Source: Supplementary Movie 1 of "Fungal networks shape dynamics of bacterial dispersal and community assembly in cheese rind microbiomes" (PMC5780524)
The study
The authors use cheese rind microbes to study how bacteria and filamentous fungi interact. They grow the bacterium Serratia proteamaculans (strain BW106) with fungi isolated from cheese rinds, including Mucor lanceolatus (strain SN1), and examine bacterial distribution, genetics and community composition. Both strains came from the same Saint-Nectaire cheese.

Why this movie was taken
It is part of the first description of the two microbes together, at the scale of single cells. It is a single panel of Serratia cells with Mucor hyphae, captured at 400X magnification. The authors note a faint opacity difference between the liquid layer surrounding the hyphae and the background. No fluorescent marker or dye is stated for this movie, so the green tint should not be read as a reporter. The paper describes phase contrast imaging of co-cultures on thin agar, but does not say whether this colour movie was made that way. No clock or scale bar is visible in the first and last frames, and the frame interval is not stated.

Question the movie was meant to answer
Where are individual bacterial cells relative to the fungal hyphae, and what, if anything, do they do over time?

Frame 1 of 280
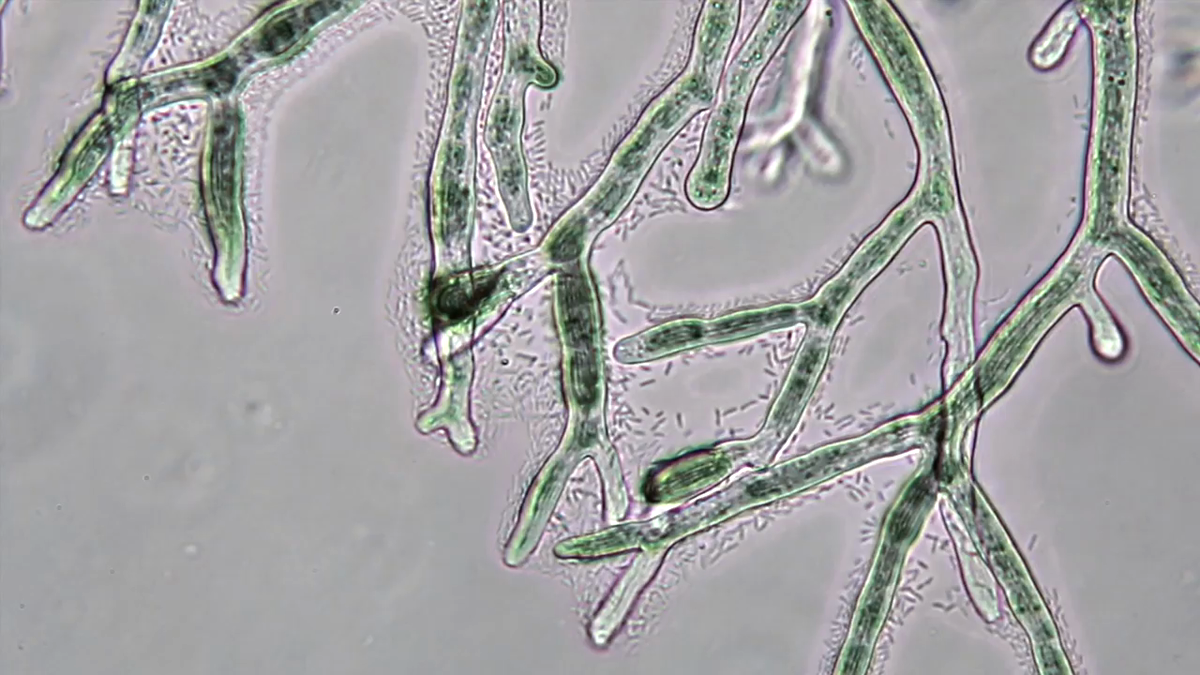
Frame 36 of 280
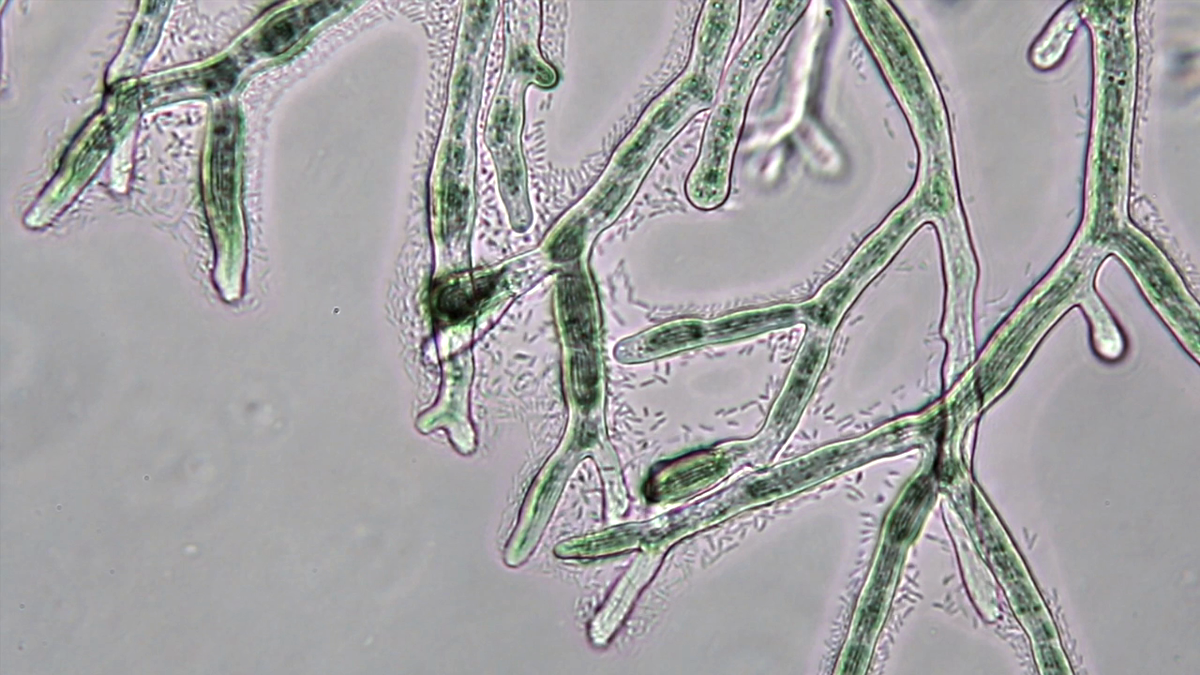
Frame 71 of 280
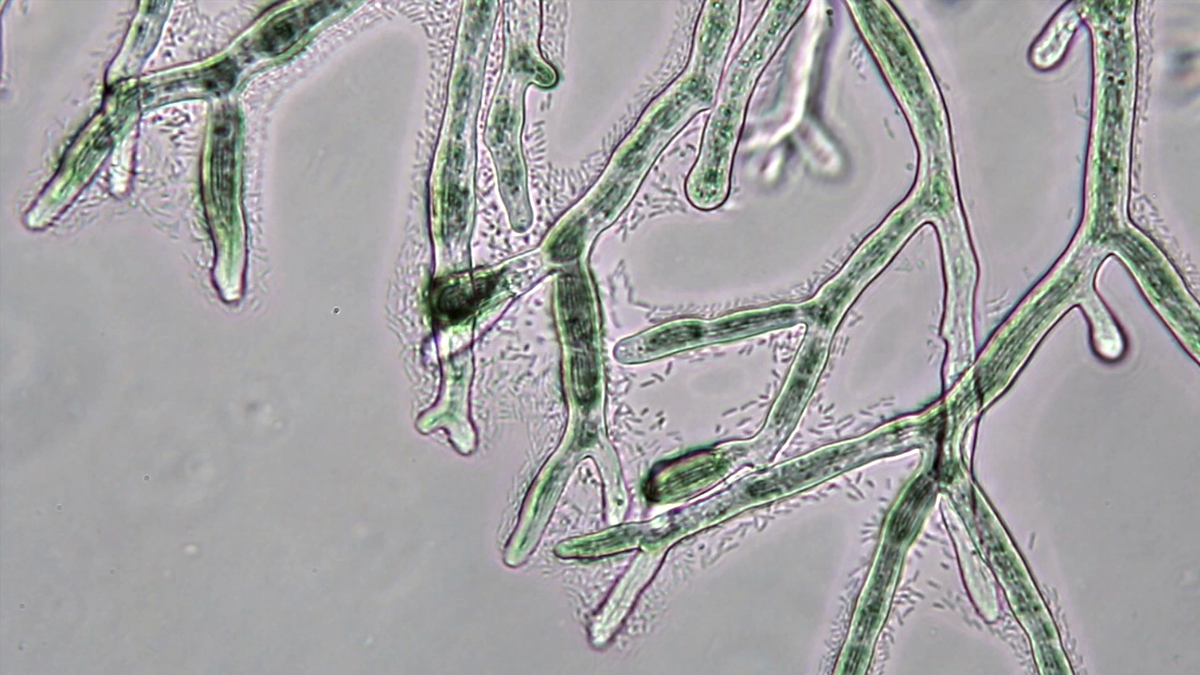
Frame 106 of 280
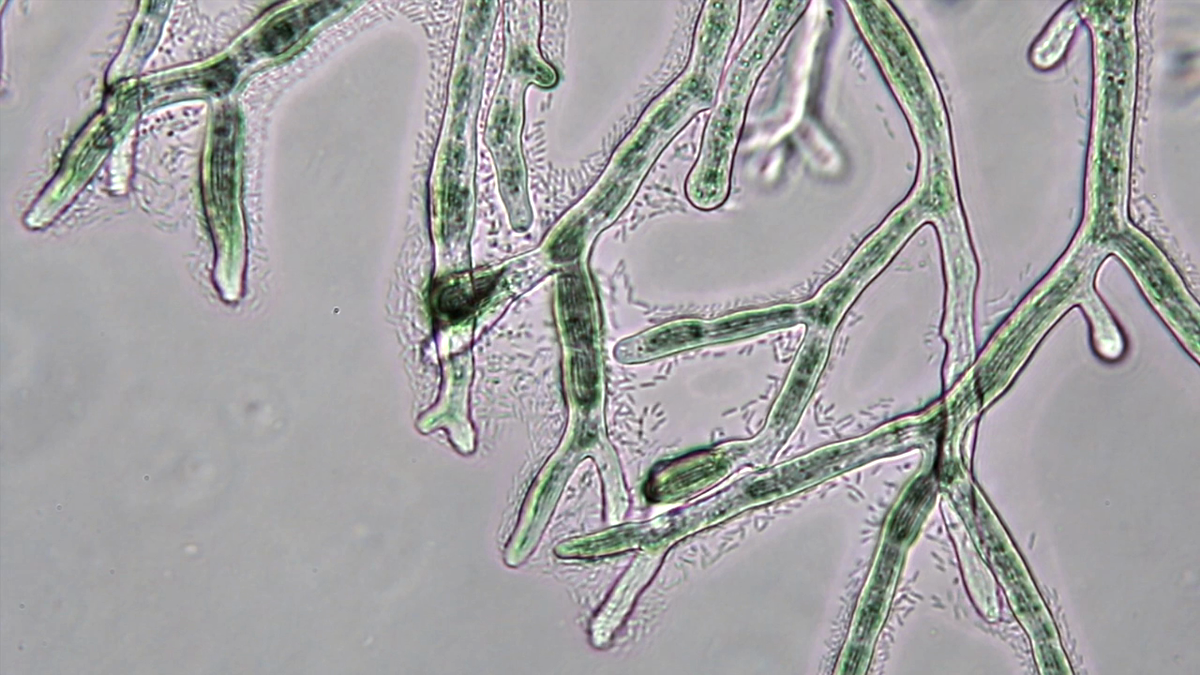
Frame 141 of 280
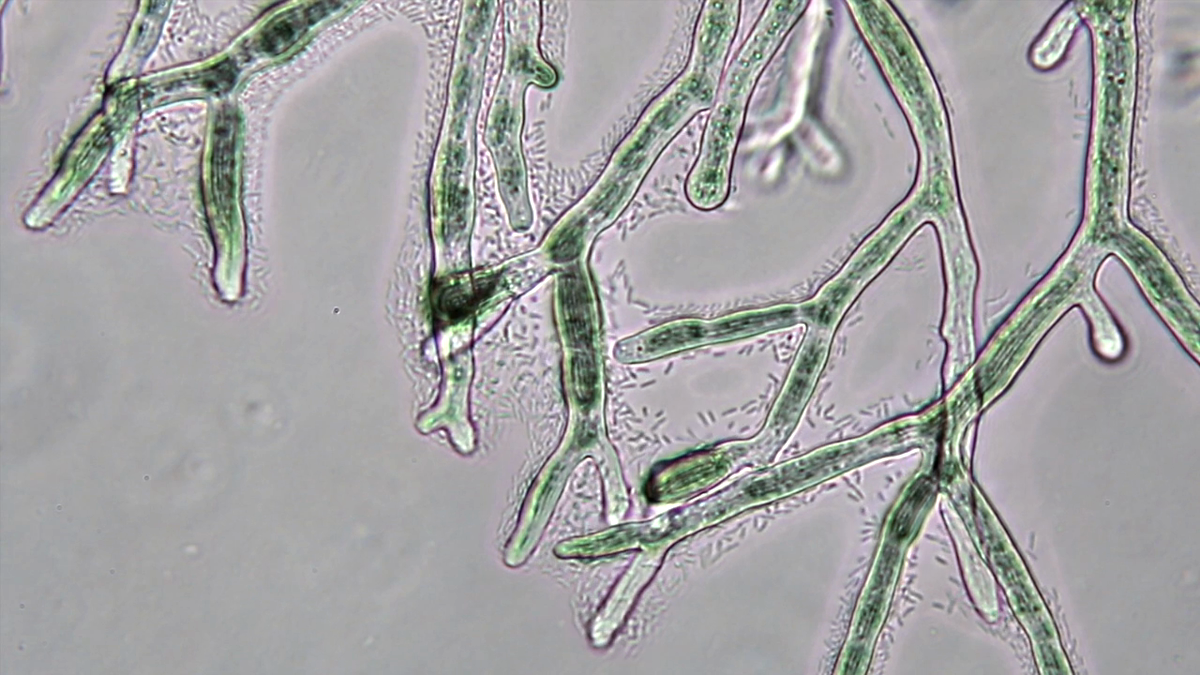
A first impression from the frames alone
One liquid zone holds two opposite edge orientations: palisades pointing outward and end-to-end rows along the edge. In the frames, the rods lining the arched notch above the central junction stand side by side with their long axes roughly across the edge, like a fringe. Rods along the upper side of the short side branch form a similar slanted fringe. The bent row at the upper gap, a few cell lengths away, has rods lying roughly end to end along a line. Both patterns last the whole movie while loose cells move nearby. A thinning contact line alone should tend to lay rods flat along the edge, so the palisades need another cause. Inference: swimmers may have run nose-first into the edge and stuck, cells may be attached by a pole, or growth may have packed them. The bent row could mark an older edge left by a receding film. The notes treat both patterns as pinned cells and do not explain the difference.

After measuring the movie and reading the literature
Edge-lining bacteria lie in mixed directions
At one notch beside a fungal thread 13 hand-measured bacteria lie roughly across the edge of the wet film, while four in a nearby bent row lean along it, but other stretches of the same edge are oblique or mixed, and why a cell takes one direction was not tested.

What cannot be settled comes first. Nobody watched these groups form, there is no flagellar or adhesion mutant movie, and I did not measure edge curvature or crowding. The cause of any direction is therefore untested.

What is seen: Serratia rods sit in a liquid film beside Mucor hyphae. By hand measurement, 13 of 13 rods on the left wall and bottom of one notch lie within 34 degrees of the edge normal; with an automatic edge it is 11 of 13 within 37 degrees. Four rods in the bent row lean along the edge (44-76 degrees, S -0.47). So the contrast exists at those two places.

It is not two clean types. On the same notch, two rods at the upper wall are nearly edge-parallel and 0 of 7 on the right slope are crosswise. The side-branch fringe is regular but oblique (8 of 8 at 29-51 degrees), and the next four rods to the right are at 46-76. At the junction slope four rods at 13-40 degrees adjoin one at 86.

The automatic survey goes partly against me. It does not confirm the notch fringe (S 0.12, interval spanning zero), and its tangential lean is as strong for inner detections (S -0.47) as for outer ones (S -0.42), as expected of a detector that also fires on hyphal outlines and halos. I use it only to note that 17 of its 21 crosswise edge detections have an along-edge one within 25 pixels.

Bent-row (4 of 4) and middle-branch (8 of 8) rods persist through all frames. Several notch-wall rods fade or change after about frame 145, when contrast also falls, so "lasts the whole movie" is only partly right.

My preferred reading, about even odds, is small side-by-side groups that meet the film limit at varied angles. In Supplementary Movies 2 and 3, 3 of 3 colonies show both directions at one rim by eye, though growing colonies may differ in cause. Stalled swimmers, inward growth into the notch, and capillary laying remain open. Tangential rims and radial order around voids are known in growing colonies, and immobile cells where liquid is short in swarms. The brightness change at the bent row cannot tell a present film limit from an old one or from halo.

Fig 1d shows the fringe unlabelled for angle; the text I read does not discuss it. Measuring angle against curvature and density, in wild type and a flagellar mutant, would test the idea.

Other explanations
1. Swimmers arriving nose-first and stalling (about 15%). For: motile cells are present; PMC11623706 describes immobile swarmers at local liquid depletion and cites edge stalls. Against: no arrivals were tracked, so untested rather than excluded.
2. Inward growth into the bay (about 15%). For: 13 crosswise rods line a concave notch, and PMC8963879 shows radial order around invaded voids. Against: the upper gap is also ringed, yet its rim has along-edge and oblique stretches; growth was not measured.
3. Capillary film limit laying isolated rods along it (about 10%). For: the four bent-row rods sit on a brightness change, about 200-205 inside and 176-181 outside. Against: two of four are 44-50 deg; brightness also rises by about 10-20 levels toward the notch and branch fringes, so halo from rods and hyphae was not separated from film. Present versus abandoned film edge is undecided.
4. Pole attachment (about 4%). Untested.
5. Optical or depth artefact (about 3% for notch wall and bent row). Rods are individually resolved, but contrast drops after about frame 145 and depth is unknown.
The remaining 3% is for causes not listed.

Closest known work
Nearest opened: PMC8963879 (passages). Nonmotile E. coli and B. subtilis growing inward around a closed area become radially oriented; it cites tangential anchoring at ordinary colony edges. Same: both rod directions at a population rim, radial in a void. Differs: growth on agarose, measured over colonies, no hyphae or swimmers.
PMC6180060 (opened, passages): tangential alignment of outermost E. coli in growing monolayers. Differs: convex colony under agarose.
PMC11623706 (opened, passages): swarmers immobile where liquid is depleted; cites stalls at swarm edges. Differs: no edge angle in the passages read.
PMC10157885 (search result only): modelled rods at a curved interface. PMC13637486 and PMC7798453 (search results only): bacteria and hyphal liquid films or hyphal attachment.
Left as new: only the description of mixed rod angles at a hyphal film edge, in one field. Title and abstract searches are a weak test of absence.

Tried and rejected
First script stopped on a software argument. Blob detector missed most fringe rods. Multi-threshold ridge detector was incomplete and sometimes displaced. Oriented filter is biased by outlines and halos, did not confirm the notch fringe, and gave an equal tangential lean for inner detections, so local claims rest on hand-digitised rods. A rule by distance from the hypha failed: S=-0.39, -0.41, -0.48 at 0-8, 8-16, 16-60 px. Brightness profiles could not decide between present and abandoned film edge. Not run: counted angles at colony rims, curvature or density against angle, tracking of arrivals.

